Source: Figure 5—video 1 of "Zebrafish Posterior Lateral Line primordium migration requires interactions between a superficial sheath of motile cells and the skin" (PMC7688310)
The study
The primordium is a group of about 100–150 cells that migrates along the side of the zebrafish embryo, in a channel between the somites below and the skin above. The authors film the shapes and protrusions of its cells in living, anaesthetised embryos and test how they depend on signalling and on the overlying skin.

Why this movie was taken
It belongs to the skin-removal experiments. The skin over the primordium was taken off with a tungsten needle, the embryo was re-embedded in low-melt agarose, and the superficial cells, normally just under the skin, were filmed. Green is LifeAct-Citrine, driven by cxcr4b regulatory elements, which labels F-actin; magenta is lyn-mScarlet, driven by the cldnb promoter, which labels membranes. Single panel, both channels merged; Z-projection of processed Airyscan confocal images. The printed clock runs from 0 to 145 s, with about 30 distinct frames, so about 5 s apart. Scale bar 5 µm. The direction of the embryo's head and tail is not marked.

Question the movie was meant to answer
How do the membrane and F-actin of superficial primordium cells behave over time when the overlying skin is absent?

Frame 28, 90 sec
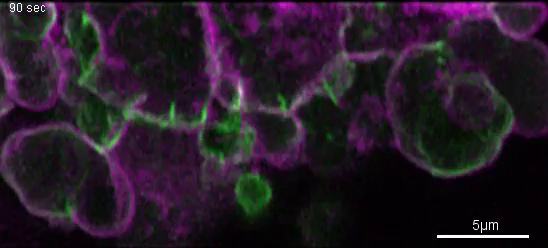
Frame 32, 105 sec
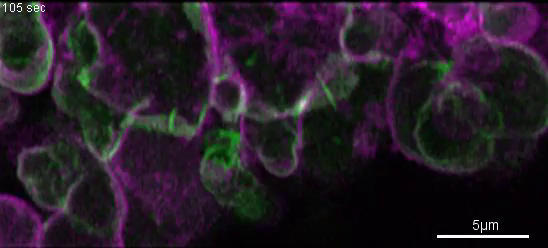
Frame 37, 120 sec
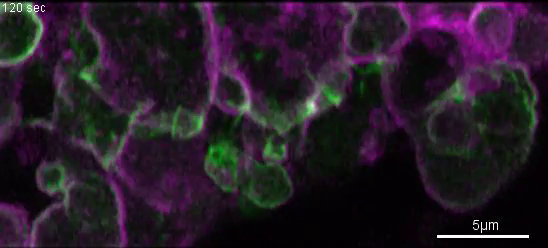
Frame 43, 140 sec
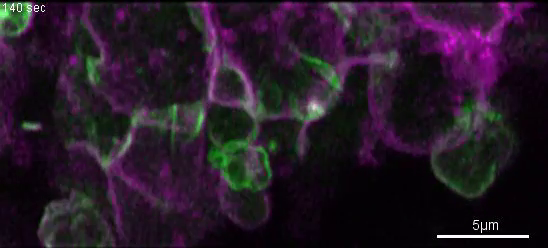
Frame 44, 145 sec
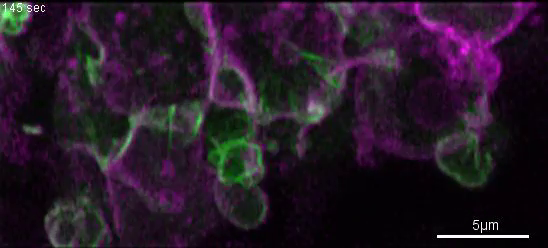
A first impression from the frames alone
A large lobe stays almost free of LifeAct, in its lumen as well as its rim, although it seems joined to a LifeAct-containing lobe. Seen: from about 115-120 s the inner lobe swells to about 5 µm with a lyn-mScarlet rim and a nearly black interior. The outer lobe across the neck has a clear LifeAct haze. The inner lobe gains no clear LifeAct rim by 145 s, while other blebs here gain one in roughly 10-20 s. Knowledge: free LifeAct-Citrine is a small soluble probe and should spread through an open cytoplasmic connection within seconds. Inference: the earlier reading, that contraction pumps outer-lobe cytoplasm into the inner lobe, is doubtful. The neck may be plugged by an actin gel, the lobe may be watery or a vacuole, or it may belong to another cell with little reporter. A lobe that inflates but does not rebuild cortex would be an unusual state.

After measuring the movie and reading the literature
Dim actin reporter in one swelling, unexplained
Late in one movie a swelling holds little, but not zero, of the actin reporter while its neighbour holds more; the level matches that seen in the same region earlier, so nothing unusual is required, but the movie cannot say why the two differ.

The tests that would decide this, single optical slices, continuity through the neck and assignment of lobes to cells, cannot be run on a merged Z-projection. What follows is one event in one movie.

After skin removal, superficial primordium cells bleb. Late in the movie one lobe of the largest protrusion looks black in LifeAct beside a green lobe. The lobe is there from 120 s, but it is not free of LifeAct: 8-11 grey levels against about 1 outside, with the outer lobe at 20 rising to 40. It is dark in membrane signal too, whereas the outer interior is not. I therefore suspected that cortex above or below the outer lobe had been projected onto it.

That reading needed two checks and passed only partly. First, comparing pixels of equal membrane signal in the same frame leaves a contrast of about twofold or more. Second, across earlier times the same region was as dim in 3 of 17 frames (30-40 s) and brighter in 14; it fell by about 40% shortly before the dark lobe appeared. In its favour, inner-level cytoplasm plus a cap scaled from the outer rim gives 82-93% of the outer signal in 5 of 5 frames, and does similarly well in 4 of 4 earlier interiors; yet if projection takes the maximum rather than the sum, the cap falls well short. Projection probably enlarges the difference, but a real one remains possible.

The rim is weak for 30 s, at 0.22-0.31 of membrane signal, while the outer rim climbs from 0.64 to 1.29. One other wall of this protrusion was equally weak for about 20 s and then gained LifeAct. The movie ends before the outcome, so failure to rebuild cortex is not established.

The lobes may not be joined. From frame 37 a band strong in both channels lies between their centres, and overlap of separate lobes would explain the difference, the sudden dimming and the rim together. A wholly non-expressing cell is less likely, since a lyn-only ring in another skinned movie reads background inside.

The paper reports that blebs begin without cortical actin and then gain it, measured in single slices. Expanding LifeAct-low and retracting LifeAct-high blebs are described in cultured cells, with an actin mesh absent from expanding blebs. I therefore read this as probably a side-by-side case of known bleb states. Its mechanism is untested.

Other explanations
Separate cell or lobe overlapping in projection (about 40%, compatible with the above). For: band between lobes from frame 37 in 5 of 5 distinct later times; outer stalk heads to another mass at frame 44; the abrupt fall in interior LifeAct between frames 34 and 37 fits another structure moving into view. Against: left outline looks continuous in frames 34-37.
True compartment difference: plug or restricted exchange (about 10%). For: persisting matched-magenta contrast and LifeAct-rich neck. Against: level not lower than in frames 10-13. Diffusion was not measured.
Watery lobe or vacuole (about 5%): fits low signal in both channels, no direct evidence; interior not at background.
Non-expressing skin cell (about 7%): lyn-only rings in Fig 6 video 1 (two seen) have interior at background; one measured, 1.8-2.4 against 3.1-4.8; the lobe here is above background.
Defocus (about 15% as contributor): wall width grows from 0.7 to 1.4 µm, though the lobe is already dim at frame 37.

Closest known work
Nearest: PMC7817837 (opened, passages): in cultured DLD1 cells, expanding blebs have low LifeAct and fluid cytoplasm, retracting blebs high LifeAct. Same two states; differs in cell type and in having no adjoining lobes in the passages read.
PMC7688310 (source, opened): same cells; actin-free birth then LifeAct gain.
PMC13083957 (opened, passages): an actin mesh in the cytoplasm and retracting blebs but not expanding ones, and proteins compartmentalised in blebs; nearest to a lumen difference.
PMC6391022 (opened, passages): zebrafish germ-cell blebs fill by cytoplasmic flow with constant cell volume.
PMC4632591 (abstract only): model of bleb retraction.
Left as new: only that both states sit side by side in one primordium protrusion, if the lobes are joined, which is untested.

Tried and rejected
I first called the contrast mainly a projection artefact, from two chosen early frames. Testing every early frame and matching magenta within frames did not support so strong a claim, and I withdrew it. LifeAct/lyn inside lumens is unstable where magenta is near background. A first rim measure was contaminated at frame 37 and replaced by the free-wall sector; it is still affected by neighbouring membranes in magenta. ROIs labelled 'hex gap' and 'bg between' fell on bright structures and are unused. A check discs are fixed in size and hand-placed, so some pixels may belong to other lobes.

